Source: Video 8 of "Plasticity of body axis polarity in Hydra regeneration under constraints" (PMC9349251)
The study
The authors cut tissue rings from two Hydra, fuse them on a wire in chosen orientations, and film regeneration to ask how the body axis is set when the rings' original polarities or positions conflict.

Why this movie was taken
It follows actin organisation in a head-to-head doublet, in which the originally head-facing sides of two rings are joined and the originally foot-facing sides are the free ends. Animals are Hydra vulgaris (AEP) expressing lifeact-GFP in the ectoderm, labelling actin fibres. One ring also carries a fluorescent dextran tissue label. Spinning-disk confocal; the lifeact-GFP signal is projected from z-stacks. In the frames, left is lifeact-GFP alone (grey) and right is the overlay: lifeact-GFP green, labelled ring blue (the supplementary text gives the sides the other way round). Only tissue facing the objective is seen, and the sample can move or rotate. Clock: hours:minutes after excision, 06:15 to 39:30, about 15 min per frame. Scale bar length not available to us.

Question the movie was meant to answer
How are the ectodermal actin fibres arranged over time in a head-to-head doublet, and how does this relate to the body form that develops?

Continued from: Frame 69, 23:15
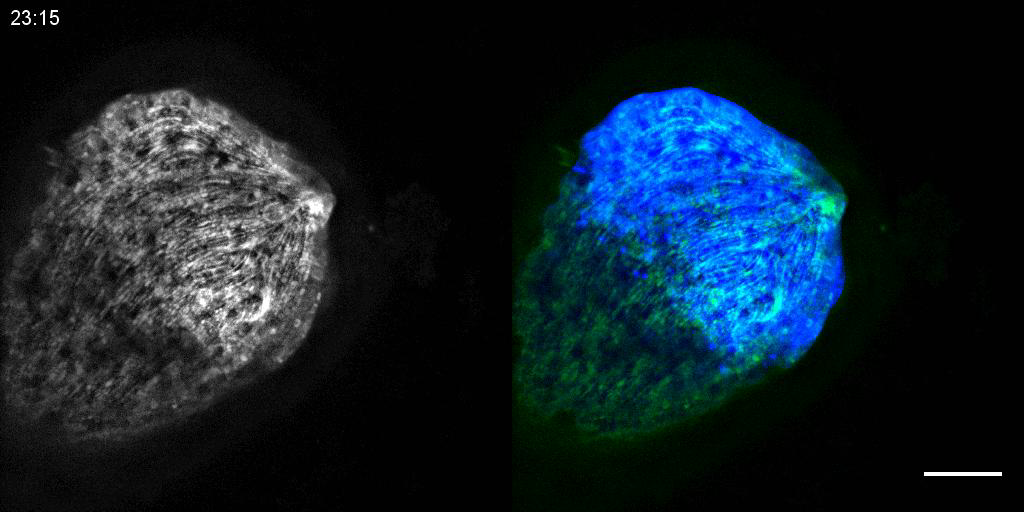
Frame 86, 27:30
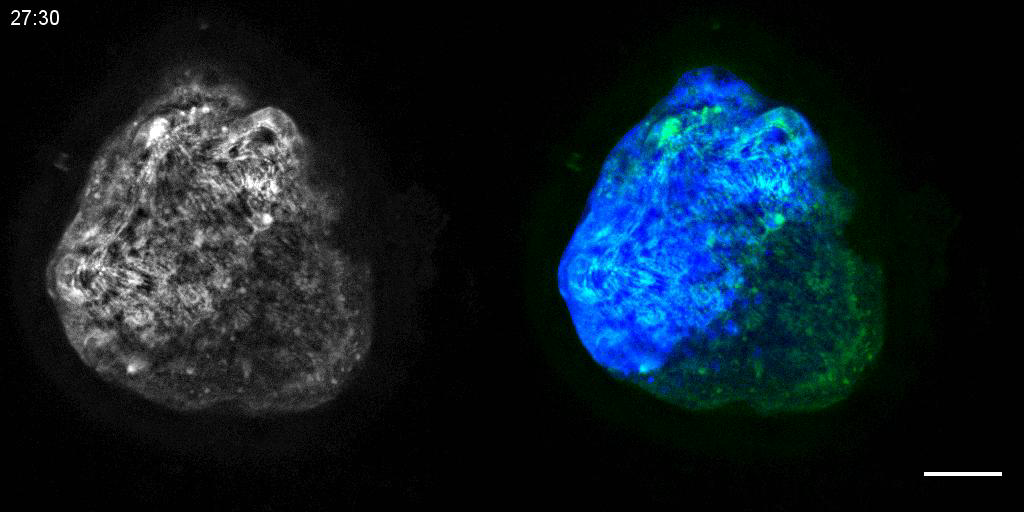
The labelled ring's free end now seems to be building the first parts of a head, although it originally faced the foot. Bulges form around the bright actin focus: one is already a shoulder with curving ectodermal fibres by 24:45, and another appears as an arc of actin at 25:00 and a ring around a dark centre at 25:15. That ring becomes a rounded dome by 26:00–26:45, so it was more likely a bulge pointing at the objective than a hole. A third dextran-labelled bulge shows behind the focus at 25:15 and again at 27:00–27:30, when the doublet shortens and turns that side into view. Their persistence through these movements favours growing structures over contraction folds.

Fibres arch around each near bulge, as around young tentacles in other Hydra. If these are tentacle buds, the focus among them is probably the future mouth region, and the labelled ring is reversing its polarity while keeping its fibre axis. Fibres still cross the dextran border at 26:00–26:45, and they draw together toward the rounded unlabelled end; their blurring at 27:30 probably reflects contraction or focus. No mouth or elongated tentacle confirms a head yet.

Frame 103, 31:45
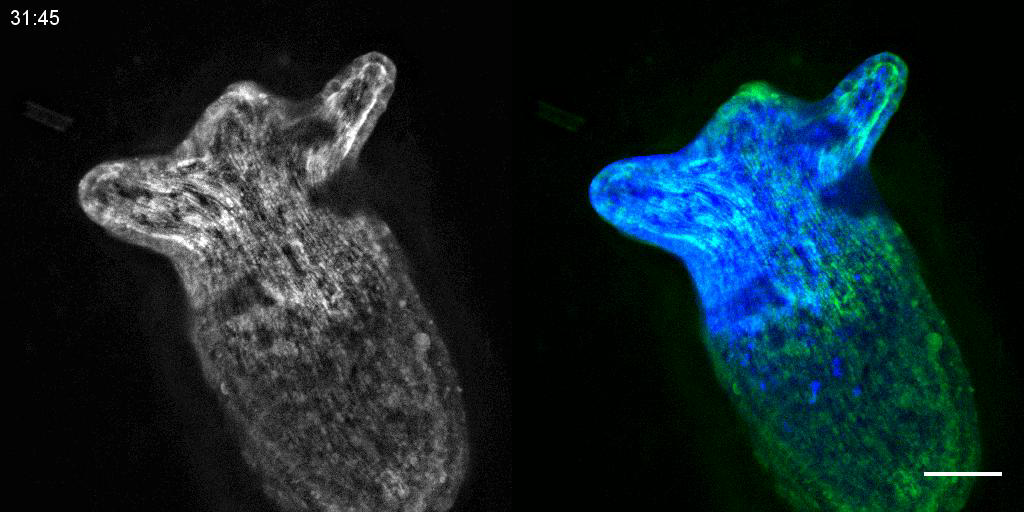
The labelled ring is building a head at its originally foot-facing end, which confirms the tentacle-bud reading of 27:30. The two bulges in view project by 29:00 and keep lengthening to 31:45, even as the body shortens at 29:45–30:15 and again abruptly at 31:30, re-extending each time, so this is growth riding on reversible contraction. Ectodermal fibres run lengthwise in each tentacle, beneath the outer cell surface, and bend smoothly into the body-axis array. The actin-rich focus caps a cone between the tentacles, probably the hypostome, where the mouth would form, though no opening is visible.

Body fibres continue through the dextran border, clearest at 29:00 and 31:00, so this ring has apparently reversed polarity while keeping its fibre axis. The buried head-facing junction remains plain body column. The unlabelled ring now forms a long trunk, as if adopting one shared direction with its original foot-facing end as the foot. That end is rounded at 30:45 and 31:30, without a recognisable basal disc, so a foot is unconfirmed. Scattered dextran specks beyond the border could be migrating cells or engulfed debris.

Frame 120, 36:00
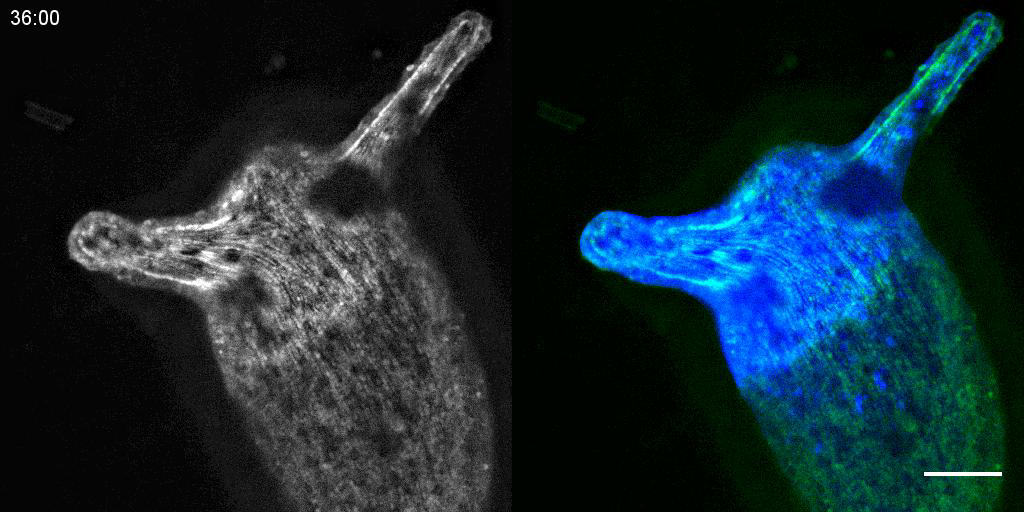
The labelled ring's head is now elaborating what it laid down earlier, as both tentacles become slimmer and the one on the far side of the cone extends to markedly greater length by 36:00. Their ectodermal fibres stay lengthwise and still curve smoothly into the body array, so myoneme order is kept while the tentacles extend. Growth and muscle relaxation probably both contribute, and single frames cannot separate them.

At 34:30 the trunk is long and narrow, with crisp parallel fibres running through the border. Within a quarter of an hour, at 34:45, the whole animal has contracted: the trunk is short and broad, its fibres are indistinct, and the far tentacle has swung out of the captured depth. By 35:00 the tentacles are back and the fibres visible again. So fast and complete a reversal fits ectodermal myonemes shortening together and then relaxing, with endodermal circular fibres likely helping to extend the body. The two rings therefore contract and stretch together as one column, with no head at the buried junction.

Dextran specks remain just beyond the border, arguing against rapid migration. The hypostome's actin cap is less distinct after 32:30, and no mouth is visible. The opposite end is out of view, so a foot remains unconfirmed.

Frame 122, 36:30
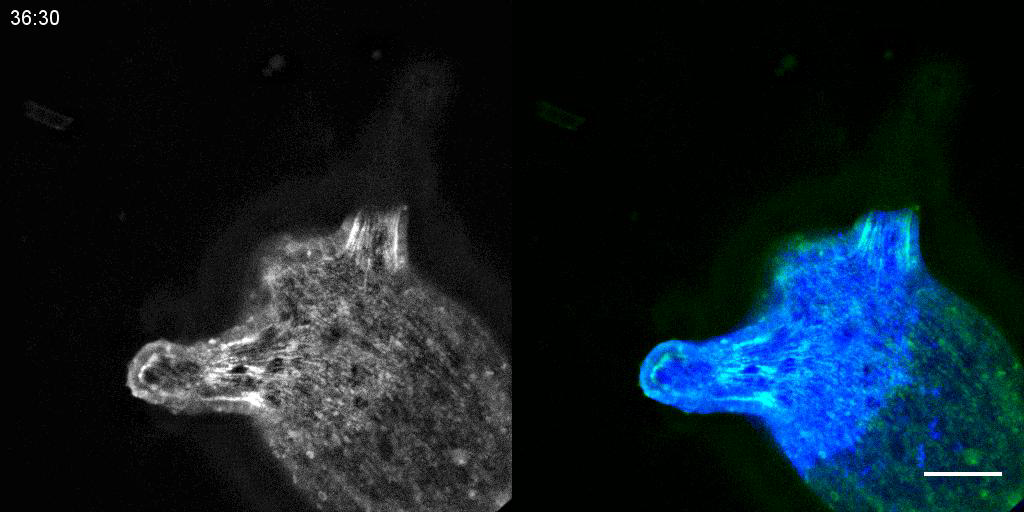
The new head is now using its tentacle muscle, so much of each tentacle's length at any moment reflects tone rather than growth. By 36:15 the tentacle on the far side of the cone is shorter and knobbly along its shaft, within a quarter of an hour, as expected if its lengthwise ectodermal myonemes shortened, although bending may contribute.

At 36:30 that tentacle seems cut off near its base, but a faint, blurred shaft continues beyond, so it has swung out of the captured depth and has not been lost. Its base, previously dark, now shows dense parallel fibres, so the dark patch was also probably tissue outside that depth.

The trunk bends and looks broader at 36:30, with less distinct fibres, probably through contraction and tilt. The dextran border stays fairly sharp with its nearby specks; no mouth is visible, and the foot end remains out of view.

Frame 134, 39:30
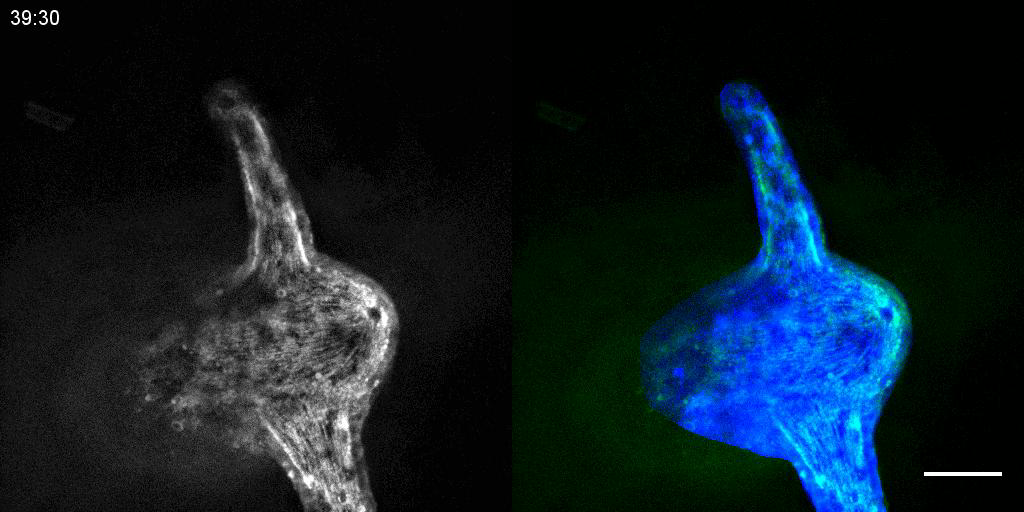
The new head now shows the fibre pattern expected of a hypostome, the mouth-bearing cone, which strengthens the case that the labelled ring built its head at its originally foot-facing end. By 37:30 the animal has turned its head toward us, and ectodermal fibres converge between the two tentacles on a small actin-poor spot. This aster persists through later changes in tilt and is crispest at 39:00, with the spot again clear at 39:30. In other Hydra the mouth lies at such a centre, where shortening radial myonemes pull it open. Here dextran fills the spot at 37:30–38:00 and 39:30 as strongly as the tissue around it, so it is probably a closed mouth site; no opening is seen.

Tentacle fibres stay lengthwise. Two extra dextran-filled projections flank the head at 37:30, and one is still clear at 37:45. Because a third bulge stood behind the cone at 25:15 and 27:00–27:30, these are probably further tentacles leaving the captured depth, although folds are possible. The trunk, junction and opposite end are hidden, leaving the foot unconfirmed. The inherited closure-site aster probably became this one, although the turns prevent continuous tracking.

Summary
Hydra's ectodermal myonemes form fibres along the mouth-foot axis, but they do not show which way it points. This doublet joined two rings that shared a fibre line but had opposed polarities. By 06:15 the labelled ring's foot-facing end had closed, leaving a disordered patch where its fibres converged. Side views at 10:00, 12:00 and 16:00 showed fibres running across a sharp dextran border, so the rings joined along one shared axis. The cap was repeatedly deformed (11:15–11:30, 12:30, 14:30, 15:45), yet the surrounding aster survived. Fibre order spread into the closure site between 17:00 and 18:15, leaving one aster around an actin-rich focus at a tapering tip. A fold-like notch lay beside this focus from 20:15 to 23:00. Bulges around it appeared at 24:45–25:15; two grew into tentacles by 31:45, and a third showed behind the cone until 27:30. The body contracted and stretched as one column, most abruptly at 31:30 and 34:45. From 37:30 to 39:30 fibres converged between the tentacles on a probable closed mouth site, completing a head pattern at an originally foot-facing end.

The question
The movie answers this partly. The ectodermal fibres kept their inherited line: they ran parallel along the doublet, crossed the head-to-head junction without a visible break (12:00, 16:00, 18:00, 19:30, 31:00, 34:30), and converged at the labelled free end (06:15, 18:15, 23:15). The body formed along this line, with tentacles flanking the focus (27:30, 31:45) and a hypostome-like aster between them (37:30–39:30). The labelled ring therefore apparently reversed polarity without turning its fibre axis, and no head appeared at the junction. In another head-to-head doublet of this study (Supplementary Video 9) a head did form in the middle, on a protrusion with a new fibre focus; here the junction fibres stayed parallel and no such protrusion arose. Fibre alignment thus matched the body axis but did not reveal its direction beforehand. Fibres drew together at the rounded unlabelled end (25:00–26:45), but a foot, an open mouth and continuous tracking of the focus were not seen, and one sample cannot show causation.

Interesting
The closure site first looked like two centres (16:15–17:15), an actin focus and an actin-poor, dextran-filled slit. Fibres then bridged them and ran straight past the slit, which was still recognisable at 23:15, so only the focus kept an aster. I am fairly sure of this outcome but not of the early pattern: two half-asters may have merged, or the slit may never have been a centre. Mounting the sample end-on and mapping fibre direction in three dimensions would test this.

The cap deformed repeatedly beside the same focus, hours before bulges appeared there. In regenerating fragments, contraction stretches and sometimes ruptures tissue at actin foci, mostly at the future head (PMC11925399). This doublet fits that pattern at an end whose original polarity was foot, but one frame per quarter hour cannot separate stretch, fold and rupture, and any role in choosing the head site is a guess. Faster imaging with dye in the cavity would reveal leaks; changing osmolarity while reporting Wnt activity would test the link.

Only the labelled ring visibly made a head, while the other became trunk. Either ring may be able to reverse, with chance, size or labelling deciding. I have low confidence about the cause; swapping the label and varying ring size across many doublets would test it.

